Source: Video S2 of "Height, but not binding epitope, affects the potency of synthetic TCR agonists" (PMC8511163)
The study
The authors link antibody Fab′ fragments against the mouse T cell receptor/CD3 complex to DNA oligonucleotides, anchor them on glass-supported lipid bilayers by annealing to membrane-bound DNA, and test how binding site and DNA tether length affect T cell activation.

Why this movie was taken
It is part of checking the ligands on the bilayer. The ligand is 17A2 Fab′-DNA (anti-CD3εγ), labelled with Atto647N, at a stated density of 0.06 per µm². White spots are Atto647N fluorescence, seen by TIRF microscopy; the description of this imaging mentions no cells. Single panel. Streaming acquisition, 20 ms exposure, high laser power (8.6 mW). The printed clock runs from 00:00 to 00:43, with no unit shown (probably min:s; this is unsure, and the frame interval is not stated). Scale bar 5 µm.

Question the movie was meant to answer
How do the labelled ligands behave on the bilayer: do they move, and how, how similar are they in brightness, and how does their signal change over time?

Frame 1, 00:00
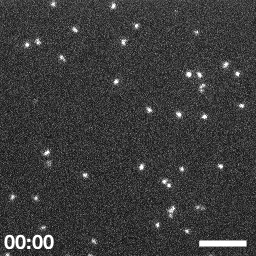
Each spot is probably a single synthetic T cell receptor ligand: a 17A2 Fab′, which recognises the CD3εγ part of the receptor complex, carrying a DNA strand annealed to a partner strand held in the supported bilayer. On a T cell, the Fab′ would grip the receptor while the DNA sets the tether length. No cells are described here, so nothing should engage the Fab′, and its motion should reflect only the anchor and the lipids. A lipid-like dye in another supported bilayer diffuses at about 2–3 µm²/s (PMC4704007), or about 0.4–0.5 µm in a 20 ms exposure. The movie tests whether these ligands are mobile, monomeric and singly labelled, and how long their Atto647N lasts under strong laser light.

At the start, the ligands are sparse and scattered without obvious order. About 40 spots in about 740 µm² give 0.05–0.06 per µm², matching the stated 0.06. Most are compact, and neighbours are similarly bright, as expected of single dyes. Those toward the lower left are dimmer than those in the upper right, probably because the laser is weaker there rather than because they carry fewer dyes. A few are elongated or broken up, probably because those ligands moved during the exposure or lie close to a neighbour. One frame cannot show mobility, and bleaching has yet to be followed.

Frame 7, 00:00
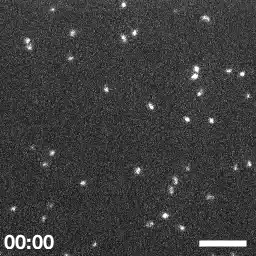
The ligands are mobile: each wanders independently in the bilayer, as expected if its Fab′-DNA rides on a lipid-held anchor. Most ligands traceable through the interval end about 0.3 to 1.5 µm from where they began, in differing directions, so this is Brownian motion rather than flow or stage drift. Some stored frames repeat the one before, so the interval holds only four steps between new exposures. At 20 ms per step, the root-mean-square displacement of about 0.9 µm gives a diffusion coefficient of 2 to 3 µm²/s, as in a fluid bilayer. One dim spot near the edge barely moves, probably a trapped ligand or stuck dye.

Two close ligands in the lower right half of the field overlap briefly, then separate, so meeting does not make them bind. This supports proximity and motion as the cause of the irregular spots noted earlier. One ligand near the centre disappears for one exposure, returns dimly close by and is soon bright again, probably Atto647N blinking or motion smear. The total count has hardly fallen, so bleaching is not yet evident.

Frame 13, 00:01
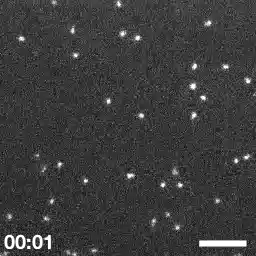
The bilayer keeps its ligands mobile and independent while the laser begins to switch off individual dyes. Near the centre right, one ligand's Atto647N goes from full brightness to a dim spot and then to nothing, and stays dark to the end of the interval. It may have bleached partway through an exposure, as expected of a single dye; a long blink, or detachment from the bilayer, is not excluded. In the upper left, one of a close pair similarly fades almost to background while its partner stays bright, though fast motion could also smear it.

Two other close pairs drift apart, one from about 0.8 to 2 µm, so these ligands are not physically coupled. Most traceable ligands again end 0.3–1.1 µm away in mixed directions. The total is still about 40, partly because ligands also enter at the edges.

The clock advances by one after only about seven new exposures. If it counted seconds, exposures would be about 0.14 s apart and a 20 ms exposure would barely smear such slow ligands, yet several are visibly drawn out. A companion movie of the same imaging runs at about 14.5 ms per exposure, which would make one clock unit about 0.1 s. The estimate of 2 to 3 µm²/s therefore stands.

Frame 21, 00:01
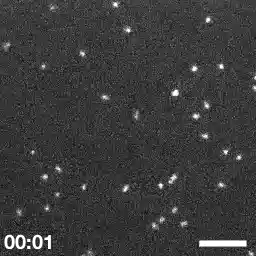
The ligands keep diffusing independently while individual Atto647N dyes switch off, and new signals appear away from the field edges. Two ligands go dark during the interval: the upper one of a loose pair in the upper left, and the right-hand one of a pair near the top. Their partners stay bright, so uneven illumination cannot explain the losses; single-dye bleaching or blinking probably does.

Two ligands appear inside the field, below the centre-right group and in the upper left, and persist. Edge entry therefore does not explain all the replacements I noted earlier. A dye leaving a dark state is likely, though fresh binding from solution is possible. Near the centre, one ligand dims and stays dim but visible, through blinking, smearing or loss of one of two dyes.

Most traceable ligands end about 0.3–2 µm away. In the lower half, two ligands come together, and their images merge and then form a double spot; their varying separation argues against a rigid link, but they have not yet parted.

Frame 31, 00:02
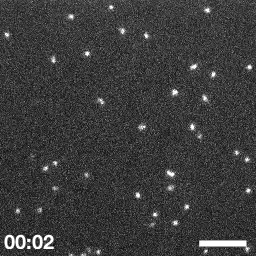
The ligands keep diffusing independently, and two dye changes look reversible, so some of the dark events I called losses were probably blinking. Near the top, a signal appears about 1.5 µm from the survivor of the pair that lost its right-hand ligand, and it persists. This is probably the same Atto647N leaving a dark state, though fresh binding from solution is possible. The central ligand that had dimmed regains compact brightness, which argues against permanent loss of one of two dyes and favours blinking or motion smear.

The close pair in the lower half is still together, but it reorients and its spacing ranges from about 0.5 to 0.8 µm, far beyond the reach of a Fab′-DNA molecule. A third ligand nears the pair, then drifts away. These are probably chance encounters.

In the lower left, a dim, nearly stationary ligand fades almost to background, probably a trapped one bleaching or blinking. With ligands entering at the lower edge, the total holds near 40.

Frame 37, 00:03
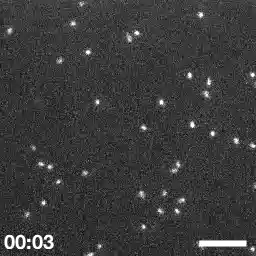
The ligands remain mobile and independent, and their Atto647N shows little net loss: nearly every molecule can be followed through, and the total stays near 40. Most end about 0.2–1.5 µm away in mixed directions. One near the top travels roughly 3 µm, its signal smeared and broken up on the way. That is unusually far compared with its neighbours, so it may have a looser anchor, though an identity swap is possible.

Signal losses here are partly reversible. The weaker ligand of the centre-right pair brightens, fades, then regains compact brightness about 1.4 µm away, through blinking or motion blur. The lower-left ligand that I called trapped and possibly bleached also recovers and shifts about 0.8 µm, so it was neither immobile nor permanently dark.

The close pair in the lower half keeps rotating and opens to nearly 1 µm, weakening any case for a bond, but still has not parted. Near the top, two ligands approach from 2.5 to 0.9 µm, probably by chance.

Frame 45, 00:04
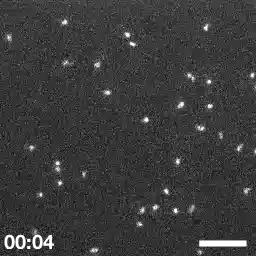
The ligands still diffuse independently, and two close pairs now show that contact between them need not become binding. Near the top, the two that had approached each other close to about 0.6 µm, swing around, then open to more than 1 µm. In the lower left, two ligands blend into one blurred signal and then resolve again in a new orientation.

Right of centre in the lower half, a double spot becomes one compact spot of ordinary brightness and stays so. One Atto647N probably bleached or entered a dark state, since two overlapping dyes should look brighter, although dimerisation cannot be strictly excluded. To the upper right of this pair, another ligand streaks, fades almost to background and partly recovers, through motion smear, blinking or both.

One ligand goes missing close to the top edge, where it probably diffused out of view, and another appears at the lower edge. The count falls only slightly, to about 36, so edge exchange still masks bleaching.

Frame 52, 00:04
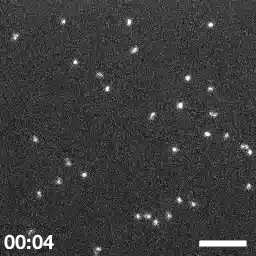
The ligands diffuse apart after close encounters, strengthening the view that their Fab′-DNA molecules do not bind one another. The two near the top, about 1.1 µm apart at the start, end about 3 µm apart. In the lower-middle group, two ligands overlap into one irregular signal and then resolve again, leaving four separate molecules. Near the right edge, two others drift to within about 0.8 µm, which on this evidence is probably another chance meeting.

The count falls from about 36 to 32, mostly because ligands leave the view: two disappear at the right edge and one at the lower edge. Only one loss clearly occurs inside the field. In the lower left, a close pair first separates by about 1.2 µm, then one member goes dark while its partner keeps ordinary brightness. Single-dye bleaching or blinking is likely, though an unseen remerging is possible. Net loss from such a small field therefore overstates bleaching here.

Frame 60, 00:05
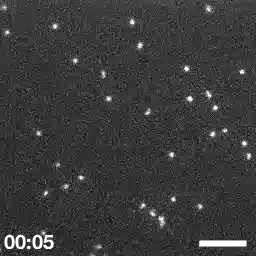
The ligands stay mobile and separate, and this interval gives another test of contact. The two near the right edge close from about 0.8 µm until their images overlap, then part to about 1.4 µm, confirming a passing encounter. In the lower-middle group, all four ligands remain detectable. The two lowest now overlap, with their outcome still open.

No Atto647N is clearly lost inside the field. New ligands appear beside the upper-left corner, the right edge and the lower edge, while one dims and vanishes at the right edge, by leaving or by bleaching. The count holds at about 33, supporting exchange with the surrounding bilayer.

Typical displacement is about 0.7–0.8 µm over five new exposures. That implies about 2 µm²/s at 15–20 ms per exposure, in line with the first estimate. The frequent broken or streaked spots fit this speed, since a ligand then moves about as far as its own image is wide while each exposure is taken, although camera noise and dye blinking could contribute.

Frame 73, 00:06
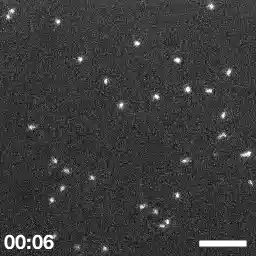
The ligands keep diffusing independently, while Atto647N dyes go dark and probably also recover inside the field. Right of centre, one ligand of normal brightness wanders as a slightly split spot, then vanishes with no edge nearby, so bleaching or blinking is likely. In the lower left, four ligands become five: a dim one brightens into a double spot that then separates. Its new neighbour could be the dye that went dark there earlier, although binding from solution is possible.

In the lower half, two ligands converge from about 2.5 to 0.5 µm and then become one spot of ordinary brightness. As in the earlier similar case, loss of one dye's signal fits better than a stable dimer, which should look brighter; quenching at contact is not excluded.

The lower-middle pair separates to about 0.8 µm, so that overlap was also temporary. Two in the upper left merge briefly and resolve. The count slips from about 34 to 32, partly because one ligand disappears near the top edge, probably by leaving.

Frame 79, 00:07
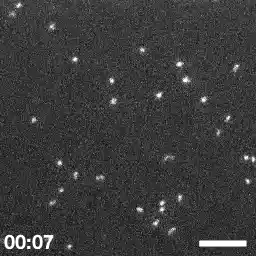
The ligands keep diffusing with no clear loss of Atto647N inside the field, and one dye probably returns. In the lower-middle group, five signals become six: a new one appears only about 0.4 µm from the ligand into which a partner had merged before one signal was lost. The missing dye has probably left a dark state, and the partner was then still present rather than bleached; relief of quenching as the two part, or another ligand arriving, is possible.

One ligand right of centre is smeared or broken up and ends nearly 2 µm away, while two in the upper right stay compact and shift only about 0.5 and 1 µm. Over four steps, one diffusion coefficient shared by some thirty ligands gives such a range by chance, so this does not show that their anchors differ. Faster motion spreads the same photons, so apparent brightness is an imperfect count of dyes.

Two ligands in the centre right approach from about 2.3 to 1.3 µm, then part to nearly 3 µm. The right-edge pair stays close but resolved. Several ligands elsewhere dim briefly and recover, so they had not bleached. At least one ligand drifts out at the top edge, leaving about 32.

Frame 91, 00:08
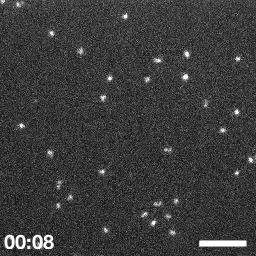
The ligands keep diffusing independently, and their Atto647N now gives one of the cleaner cases of recovery. Of the two ligands left of centre, the upper one goes dark, stays dark briefly, then returns dimly and finally at full brightness, close to where it was last seen. Blinking fits better than bleaching followed by a chance replacement. In the lower half, left of centre, another signal appears dimly more than 2 µm from the edge and persists, probably a reviving dye, although fresh binding is possible.

The smeared ligand right of centre becomes compact and ends only about 0.8 µm away, as expected if the earlier long move was chance. The bright upper-right ligand turns double-lobed, then compact again, probably through motion during the exposure, since other ligands do the same.

In the lower-middle group, two ligands nearly overlap and then part. One ligand leaves at the lower edge and another appears near the top. The total holds at about 32, with no clear bleaching.

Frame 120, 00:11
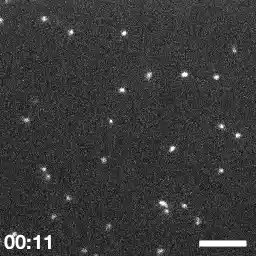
The ligands keep diffusing freely, and two in the upper right go dark well inside the field. By the end neither is visible, although one signal flickers back on the way. Leaving through an edge is an unlikely route from there, so bleaching or a long Atto647N dark state fits better. One ligand does leave at the right edge, while others enter at the lower and upper-left edges, holding the total near 30.

Typical displacement is about 1.8 µm over nineteen new exposures, against about 0.8 µm over five earlier, close to the square-root growth expected of Brownian motion. One bright ligand in the upper right keeps within about 0.7 µm throughout. Among this many random walkers a few should linger like this, so extra anchors need not be invoked. Its brightness exceeds that of ligands in the same region by only about a third, short of the doubling expected of two dyes; ligands in this part of the field are all brighter, probably because the laser is stronger here. A spot at the left, far dimmer than any mobile ligand, stays fixed, probably a stuck dye lying on the glass or in a defect.

Two lower-left ligands approach from 3.4 µm, overlap, then resolve; two in the lower-middle group merge and part to about 2 µm, again without lasting binding.

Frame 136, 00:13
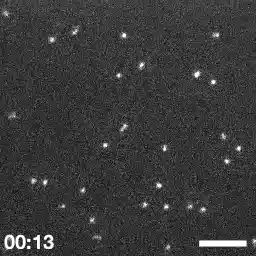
The ligands keep diffusing independently, and three close groups now come apart, further evidence that contact does not bind their Fab′-DNA molecules together. In the lower-middle group, two ligands overlapping beside a third spread until all three lie more than 2 µm apart. The lower-left pair merges into one signal about twice as bright as either ligand alone, holds that brightness for several exposures, then separates to about 1.2 µm. That doubling is what two superimposed dyes should give, so it strengthens the idea that earlier merged spots of ordinary brightness had lost one dye's signal.

In the upper right, two ligands close from 3.3 to about 0.9 µm, then part to 1.9 µm. The brighter of them now moves about 1.3 µm, so its earlier lingering was temporary, as chance would give.

The faint, fixed signal at the left sinks into the noise of single frames but is still there when they are averaged, so the stuck dye has not bleached. No mobile ligand is clearly lost inside the field. Edge exchange leaves about 29.

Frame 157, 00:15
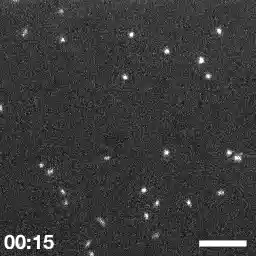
The ligands keep diffusing independently and meeting without binding, and one Atto647N now goes dark well inside the field. Near the centre, two ligands stay separate until the upper one, bright almost to the end, is gone. Only a dim spot remains, near the lower one's last position. An exit through an edge is implausible there, so bleaching or a dark state is likely.

In the upper left, two ligands close from 2.7 to about 0.9 µm, then part to 3 µm. The bright upper-right pair overlaps, then reopens to 1.9 µm at a new angle. In the centre right, three ligands crowd together. Two of them now form one broad signal of about twice the ordinary brightness, again as superimposed dyes should, with the outcome still open.

A mobile ligand at the left wanders to the edge. It is a different molecule from the fixed, much dimmer spot nearby, which has not moved. One ligand leaves near the lower right corner while others enter at the top and lower edges, so the total holds at 28–29.

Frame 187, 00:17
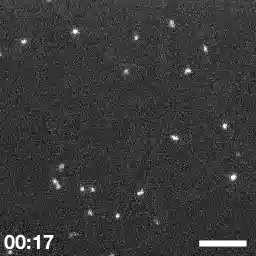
The ligands keep diffusing and exchanging neighbours, and dye loss inside the field now becomes visible in the count. The crowded centre-right group soon resolves into three separate ligands, so its broad, bright signal was indeed two superimposed molecules, not a dimer. Two ligands there later converge and end as one spot carrying about 1.7 times the light of either, so both dyes are still emitting and merely overlap.

Three signals go missing well inside the field: one of the three upper-right ligands, one that dims in the lower-middle group, and one to its right that was at full brightness until shortly before the end. Overlap does not hide the upper-right one, because neither neighbour brightens. Bleaching or long Atto647N dark states are likely. The sudden loss from full brightness, without a half-bright stage, is what a single dye should do. Another lower-middle ligand disappears briefly and then probably returns, consistent with blinking.

At least one ligand leaves through the top edge. The total falls to about 24, from roughly 40 at the start, suggesting that replacement from the surrounding bilayer no longer fully masks dye loss.

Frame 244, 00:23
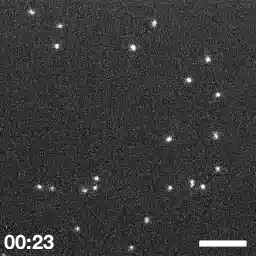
The ligands keep diffusing without binding, while Atto647N recovery and loss both act inside the field. The bright centre-right spot soon gives way to separate ligands. At almost the same time two signals light up several micrometres from any edge, each about 2 µm from where a dye had recently gone dark, and both persist. They are probably those dyes leaving long dark states, though fresh binding from solution is possible. The count therefore rises from about 23 to 25–26 before ending at 22, so part of the earlier drop was reversible.

Five ligands remain visible in the lower left. They repeatedly crowd, line up and regroup, which suggests chance encounters. The upper-right pair closes from 3 to about 1.1 µm, then reopens to 3 µm.

Two mobile signals go missing inside the field: one bright upper-right ligand early on, where an exit through the top is possible but less likely, and one of two lower-middle ligands. Bleaching or a long dark state fits best. The dim, fixed spot at the left also vanishes about two thirds of the way through, and its signal drops to background at once, as a stuck dye bleaching should. Survivors keep roughly ordinary brightness, so the signal is lost molecule by molecule, not through uniform dimming.

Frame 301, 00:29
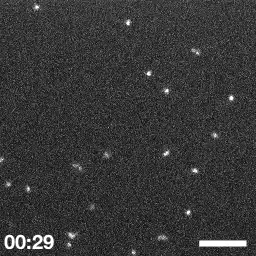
The ligands keep diffusing freely while Atto647N switching, loss and edge exchange almost balance: the count stays at about 21–22. Near the upper centre, one of two bright ligands goes dark, leaving a single compact spot. Some twenty exposures later a bright signal appears less than 2 µm from where the dye was lost and persists, far from any edge. A ligand would typically diffuse about that far in that time, so the same dye probably left a long dark state, though fresh binding from solution is possible. Short absences are therefore a poor measure of bleaching.

Other losses last to the end of the interval. One of three upper-left ligands disappears early, and a centre-right and lower-right group of five shrinks to three, although one of its signals seems to drop out and return on the way. Bleaching or dark states fit these losses best. New ligands enter at the left edge and probably the lower edge, offsetting them.

The lower-left ligands, crowded earlier, spread over several micrometres, supporting chance encounters. Several look dim or broken, partly because the laser seems weaker in that part of the field and partly through motion smear or blinking, since one of them was compact shortly before.

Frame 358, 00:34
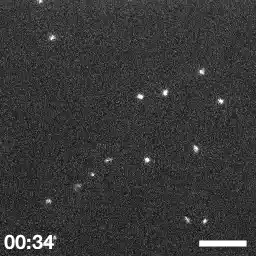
The ligands keep diffusing without binding, while Atto647N loss and exits through the edges cut the visible count from about 21 to 14–15. Two close centre-right ligands become a single dim spot, far enough inside the field that bleaching or a long dark state is the likeliest cause. The survivor stays smeared for a while, then ends compact and near normal brightness, so its dimness was probably motion or blinking. In the lower left, one of two ligands disappears while bright. A faint smeared signal turns up at the end, but more than 5 µm from where that ligand was last seen, too far for it to have diffused, so it is another molecule or another dye recovering.

Other losses are physical departures: one ligand drifts out at the top, and some near the lower edge probably leave too. The bright centre pair approaches to about 1.5 µm, rotates and reopens to about 2.5 µm, with both dyes persisting.

The count is now below 40% of the start while survivors remain bright, consistent with stepwise loss of individual dyes. Edge exchange and random fluctuation prevent this from being a pure bleaching rate.

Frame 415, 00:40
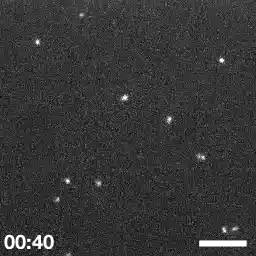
The ligands keep diffusing freely, while dye switching and edge exchange make the smaller population fluctuate: the count ends near 12, after swinging between about 12 and 14. The two upper-right ligands go dark within an exposure or two of each other while all other ligands keep their brightness, so the laser did not dip; coincident blinking is likely. Both signals flash back. One persists at full brightness, so its Atto647N had only entered a dark state. The other lasts about two exposures close to the right edge, then is gone, by crossing the edge or by going dark.

A clearer loss occurs below the centre. One ligand stays bright through most of the interval, then vanishes within one or two exposures, several micrometres from any edge, with no neighbour close enough to hide it, so bleaching or a long dark state is likely.

The bright centre pair opens from about 2.5 to more than 5 µm, so these two ligands were never coupled, while the lower-right pair ends about 1.1 µm apart. Ligands enter at the top and lower edges as one leaves at the top. Most survivors stay compact and bright, again fitting loss molecule by molecule.

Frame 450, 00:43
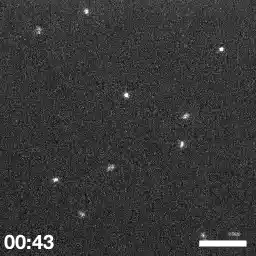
The ligands end the recording as they began, as mobile molecules that meet without binding, while their Atto647N still blinks. In the upper right, a bright ligand dims, goes fully dark for about four exposures and then returns at full brightness within about half a micrometre of where it was lost, with no other ligand near. This is one of the clearest recoveries here and again shows that a missing signal is not proof of bleaching.

Two lower-left ligands close from 2.3 to about 1 µm, then part to 4.5 µm. The lower-right pair spreads, regroups until its images blend, and ends dim but 3.3 µm apart. The double-lobed ligand right of centre stays a single spot, so its split image was probably motion.

One ligand leaves at the lower edge, and none is clearly lost inside. The final 11–12 signals are just over a quarter of the start. Most survivors remain bright, fitting mostly single-dye, monomeric ligands lost one by one. Root-mean-square displacement, about 2.1 µm over 23 new exposures, still gives 2 to 3 µm²/s at 15–20 ms per exposure; mobility has not visibly changed.

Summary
Each spot is probably one synthetic T cell receptor ligand: a 17A2 Fab′-DNA molecule annealed to a DNA strand held in a supported bilayer. With no cells described, nothing should engage the Fab′, and lipids and anchor probably set its motion. From 00:00 to 00:43 the ligands wander independently, without net drift, as in Brownian motion. They repeatedly meet, overlap and part: of 55 tracked approaches to within 0.8 µm, 40 were followed until the two ligands were more than 1.5 µm apart, usually within a few exposures. Contact therefore does not lead to lasting binding.

Meanwhile the laser thins the visible population. Counts run from about 40 at the start through 32 at 00:07, 24 at 00:17 and 14–15 at 00:34 to 11–12 at 00:43. Some Atto647N dyes go dark well inside the field, by bleaching or long dark states; others recover. Ligands also cross the edges, first masking dye loss and later blurring its rate.

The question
Mobility is clear. Mean squared displacement grows in proportion to time and is the same early and late, giving 2–3 µm²/s at 15–20 ms per exposure. The clock cannot count seconds: it advances once per about seven new exposures, probably in tenths of a second, and the ligands' smearing shows that each exposure fills most of the frame interval. Step sizes fit one population; the only clearly fixed molecule is a very dim spot at the left, which disappears at about 00:21.

Brightness is similar once position is allowed for. Ligands in the upper centre-right are about twice as bright as those in the lower left, probably because the laser is uneven. After correction, most ligands differ by under 20%. Overlapping pairs give about twice the light (00:12, 00:15), and no long-lived mobile ligand does so alone, so most are probably singly labelled. Smear and blinking create dim frames.

Signal is lost molecule by molecule: survivors keep their brightness, and isolated ligands that vanish inside the field go from full brightness to nothing within one or two exposures, mostly without a half-bright stage, as single dyes should. The count falls e-fold in about 250 exposures, roughly 4–5 s, but edge exchange and blinking make this only an apparent rate.

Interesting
1. Signals disappear and return near the same place (00:08, the upper centre before 00:29, upper right at 00:43), after gaps of a few to about twenty exposures. Atto647N probably enters reversible dark states, though fresh binding from solution is possible. I am moderately sure. Washing away free ligand, then changing oxygen scavenger or triplet quencher, would separate these; a second dye on the same ligand would confirm identity.

2. Two converging ligands sometimes become one spot of ordinary brightness (00:04, 00:06), and after the second case a signal reappears beside the survivor by 00:07. One dye may have blinked by coincidence, or contact may quench Atto647N. Other merged pairs stay doubly bright, which argues against regular quenching, so confidence in anything beyond coincidence is low. Two-colour ligands and co-tracking, compared with simulated chance encounters, would test it.

3. The count falls although ligands keep entering from outside. Neighbouring bilayer is probably also being bleached, or ligands are slowly detaching. Bleaching is likelier, but detachment is untested. Illuminating a smaller area, or pausing the laser and recounting, would separate bleaching from loss of the DNA anchor.

